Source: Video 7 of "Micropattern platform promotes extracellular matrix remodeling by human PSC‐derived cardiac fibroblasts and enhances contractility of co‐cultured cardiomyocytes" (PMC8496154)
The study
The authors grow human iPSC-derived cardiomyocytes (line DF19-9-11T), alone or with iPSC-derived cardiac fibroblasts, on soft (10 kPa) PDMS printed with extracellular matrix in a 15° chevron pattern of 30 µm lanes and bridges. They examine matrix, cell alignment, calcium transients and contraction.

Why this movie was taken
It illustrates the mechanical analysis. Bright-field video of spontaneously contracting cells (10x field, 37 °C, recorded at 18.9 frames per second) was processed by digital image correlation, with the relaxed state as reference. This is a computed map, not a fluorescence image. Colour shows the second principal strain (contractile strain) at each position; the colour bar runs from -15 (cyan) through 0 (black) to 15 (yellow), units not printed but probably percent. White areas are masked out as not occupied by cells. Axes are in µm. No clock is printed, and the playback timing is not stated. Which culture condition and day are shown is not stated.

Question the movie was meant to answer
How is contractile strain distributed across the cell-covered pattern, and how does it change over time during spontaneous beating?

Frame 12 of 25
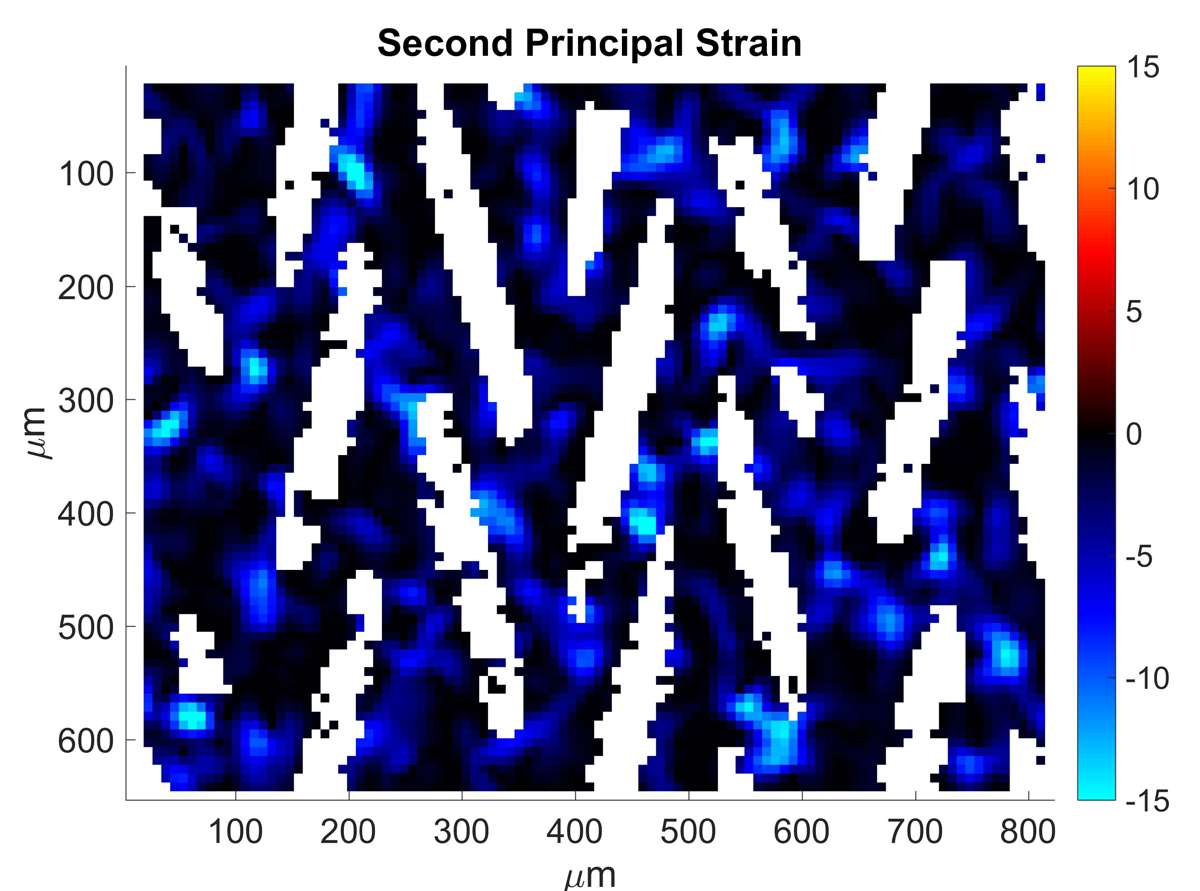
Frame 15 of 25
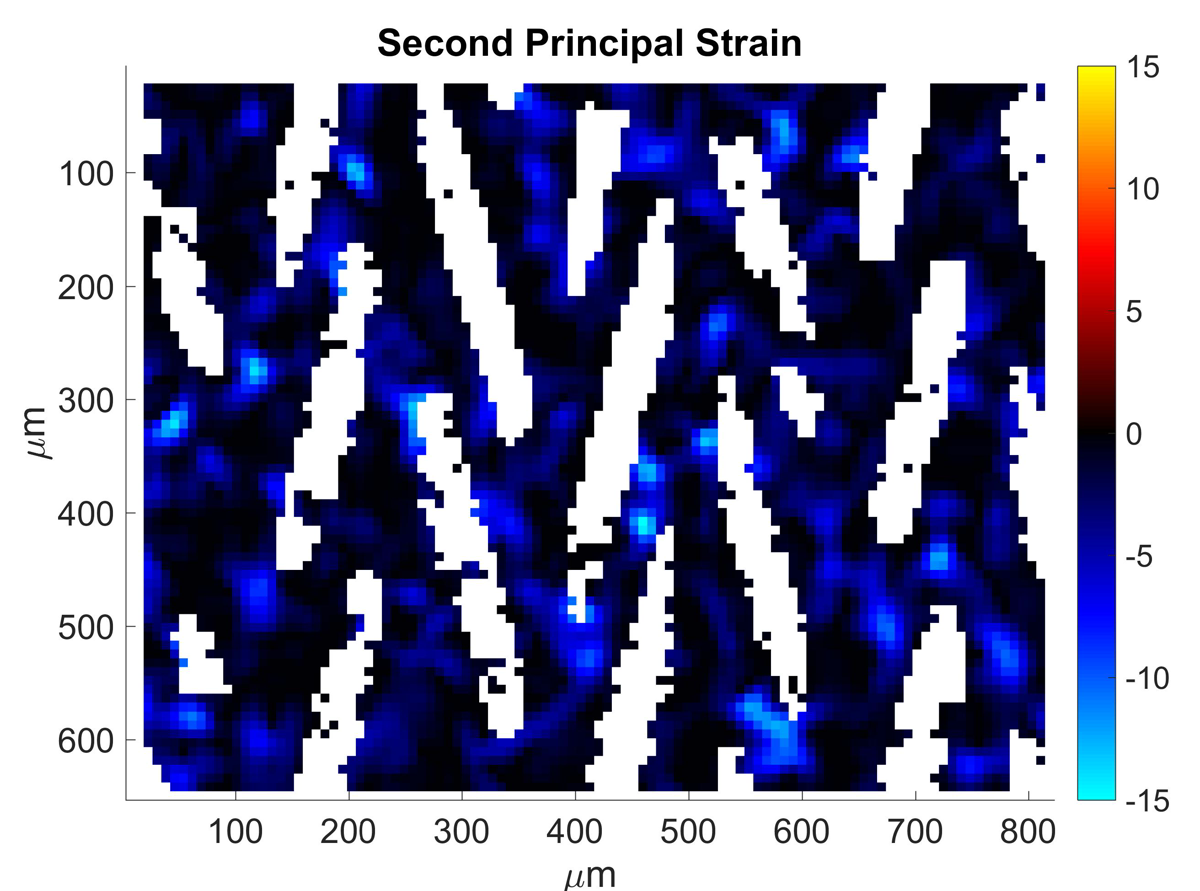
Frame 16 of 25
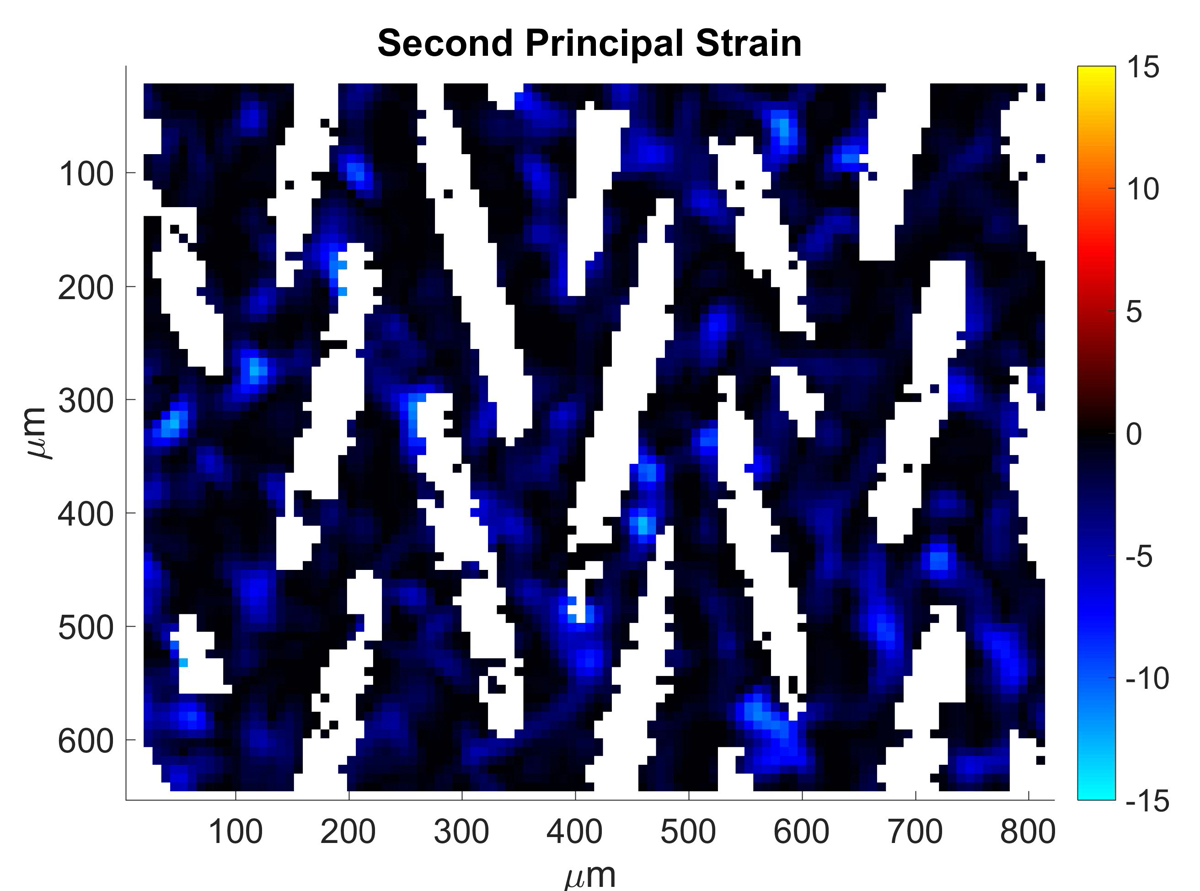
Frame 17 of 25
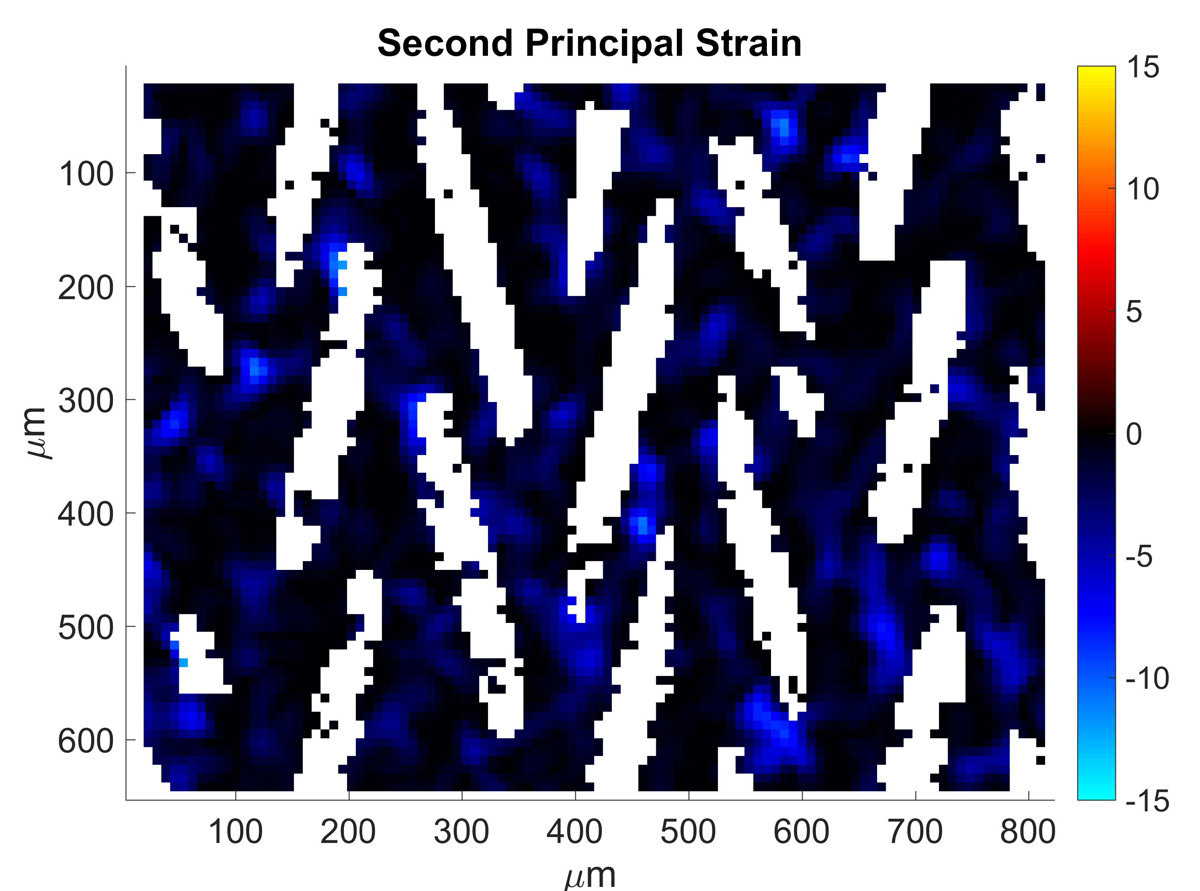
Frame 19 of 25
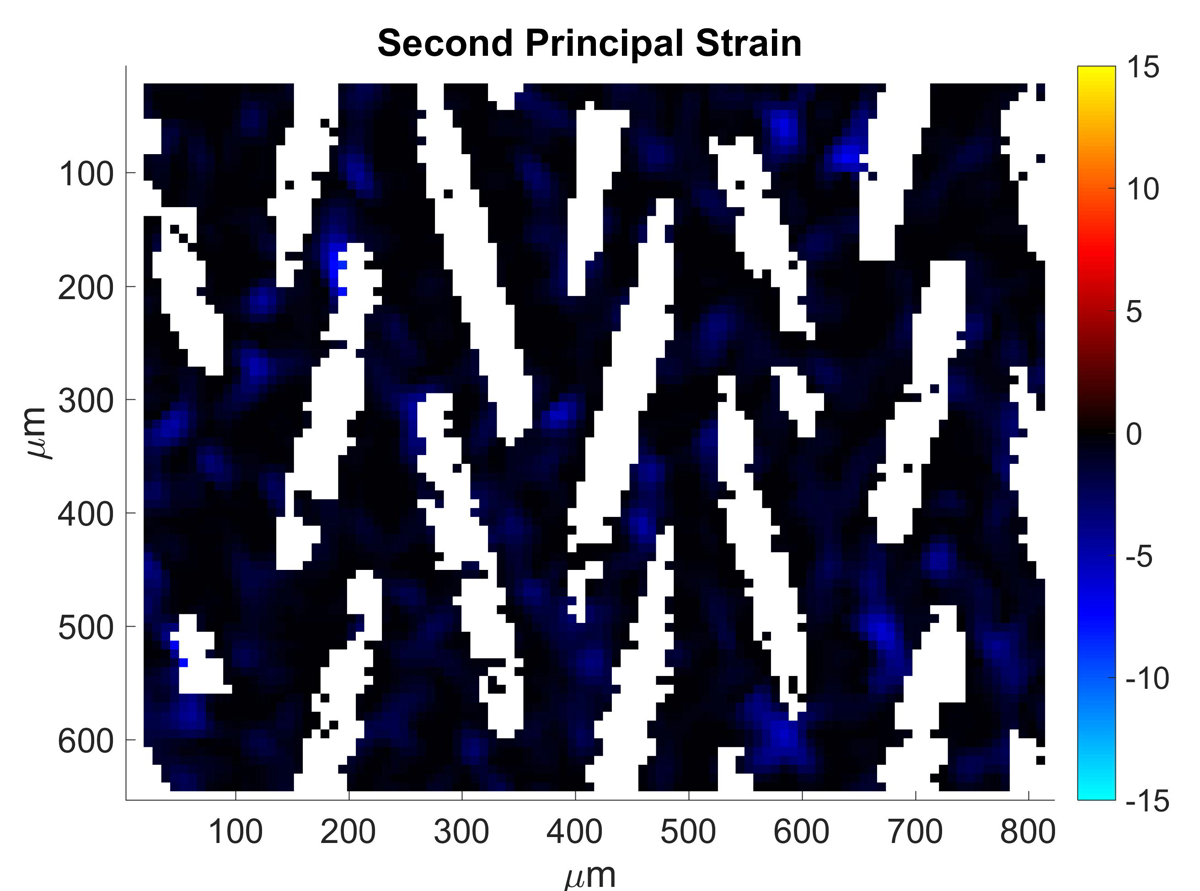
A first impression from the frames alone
A few gap-edge sites keep shortening while the network relaxes. Seen: these sites are weak or absent at early peak. They strengthen from about frame 12-13, and the first two peak near frames 16-17, when nearly every other focus is losing strain. The third, at the notched gap below the central junction, is strong around frames 13-16 and is not singled out in the notes. Established: in the intact heart, segments that are weak or late can shorten after their neighbours start to relax (post-systolic shortening). Inference: these could be late or weakly loaded cells, or passive tissue compressed by recoil, which would be a small-scale equivalent. The main alternative is poor correlation at mask edges, since all of these sites touch a ragged edge and the mask is offset from the true gaps.

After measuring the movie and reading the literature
Few spots keep narrowing as heart-cell sheet relaxes
In the one filmed beat of a patterned human heart-cell sheet, two of three named spots are narrowest about a quarter of a second after the sheet as a whole, but one of the two lies in a cell-free gap and the other also changes focus or height, so shortening by late cells is not shown.

Three limits come first. Only one beat of one field is available, no calcium or sarcomere signal exists at these spots, and a field-wide test of the proposed mechanism failed: early stretch does not predict late narrowing (rho -0.06).

The sheet's mean contractile strain is deepest at frame 11 and half gone by frame 17. The reader named three gap-edge spots that keep shortening afterwards. Two of three peak clearly late. Lower-left starts near zero and is deepest at frames 16-17; upper-left is strong early and gains about a third more by 16-17. The notch is a plateau, not clearly late. Late peaks are rare: 55 of 1,619 strong blocks peak at frame 16 or later.

Video S6 proves to be the raw bright-field of the same beat. Strain recomputed from it without a mask follows the published mean trace at r=0.9995. Across 12 window and reference combinations, lower-left peaks at frame 14-16 and upper-left at 15-17, against 8-11 for three control foci. A synthetic beat with one shared time course gives no late block, against 127 in the real one. So mask edges alone did not create the lateness, although strain size falls sharply with the largest window.

What moves differs from 'cells at gap edges'. Lower-left is not at a bare gap: S6 shows a dark spindle in a cell-covered area. One flank moves in by about a micrometre, the other hardly moves, and the spot is stretched early while the clump below contracts. But sharpness there rises 22% and brightness 14% as the strain peaks, so a height or focus change may contribute. Upper-left is in focus and well tracked, but it lies inside bare substrate: one rim stays pulled in while the other reverses late. That is a narrowing gap, not a shortening cell.

Late electrical activation is unlikely, since conduction would cross the field in under 10 ms. Passive squeezing and slow relaxation remain untested against each other.

The paper uses only the maximum field mean and shows only peak maps; other figures opened show no strain timing. The nearest paper, PMC9299844, already reports regional timing differences under uniform activation, on rigid surfaces but not on a soft gel. What is left is a few late spots on a soft pattern: a real but small new case of a known kind, with no shown cause.

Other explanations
(a) Mask-edge or correlation artefact as sole cause, about 10%. For: 39% of white blocks are truly bare gap by an approximate texture map, and late blocks are enriched within 16 µm of bare gaps at every threshold tried (frame 16 or later: 25-38 of 55; all strong blocks: 243-488 of 1,619). Against: mask-free recomputation, windows and references, kymograph, synthetic beat. The synthetic beat had smaller strains (645 strong blocks against 1,204) and no focus change, so it does not exclude every artefact. The window does explain strain painted on bare substrate.

(b) Active prolonged shortening by slow-relaxing cells, about 15%. The held right rim at upper-left fits; nothing available separates it from passive squeezing.

(c) Out-of-plane motion or refocusing, about 12% overall and higher at lower-left. Newly tested: lower-left sharpness 1.22 and brightness 1.14 at frame 16, correlation after tracking 0.94, all changing with the late peak; the notch also changes (sharpness 1.36, correlation 0.91). Upper-left and the fourth site hardly change. This weakens the lower-left case.

(d) Late electrical activation, about 3%. Published conduction is 10-15 cm/s, under 10 ms across this field, against a lag of about 5 frames (265 ms at 18.9 fps).

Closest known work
Nearest: PMC9299844 (opened in passages). hiPSC-CM monolayers on rigid surfaces show regional multi-peaked contraction despite uniform action potentials, modelled as cell-to-cell heterogeneity. Same: local mechanical timing differences with uniform activation. Differs: it reports simple twitches on a 22 kPa hydrogel and measures pixel motion; here the substrate is 10 kPa PDMS, peaks are single but late, and the measure is strain. What is left as new: a few local late-narrowing spots on a soft patterned substrate, in one beat.

PMC12141862 (opened in passages): later FIDIC study with a 31.2 µm window and 7.8 µm spacing; field-average kinetics and spatial strain heterogeneity; no late gap-edge foci in the passages read.
PMC6895104 (opened in passages): DIC maps of synchrony and propagation in beating tissue; no late shortening in the passages read.
PMC13574337 (opened in passages): sarcomere tug-of-war and popping, often at the end of contraction, in iPSC-CMs on soft gels; same principle at sarcomere scale.
PMC7775100 and PMC3106846 (search openings only): post-systolic shortening in infarcted or ischaemic hearts.

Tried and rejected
Mask-edge artefact as sole cause: not supported. Baseline noise: pre-beat recomputed mean strain only -0.04 to -0.2. Clipping: at most 25 of 6,033 blocks, none at frames 16-17. Early stretch predicting lateness across the field: failed, rho -0.06. Notch as a late site: not upheld; its lateness ratio is about 1, a 1-D line there lengthened, and its distance to a bare gap changes from -11 to +59 µm with threshold. 1-D tracking at lower-left jumps several µm in one frame and is not used for numbers. The speck near (387,308), still rising at frame 25, was not pursued.

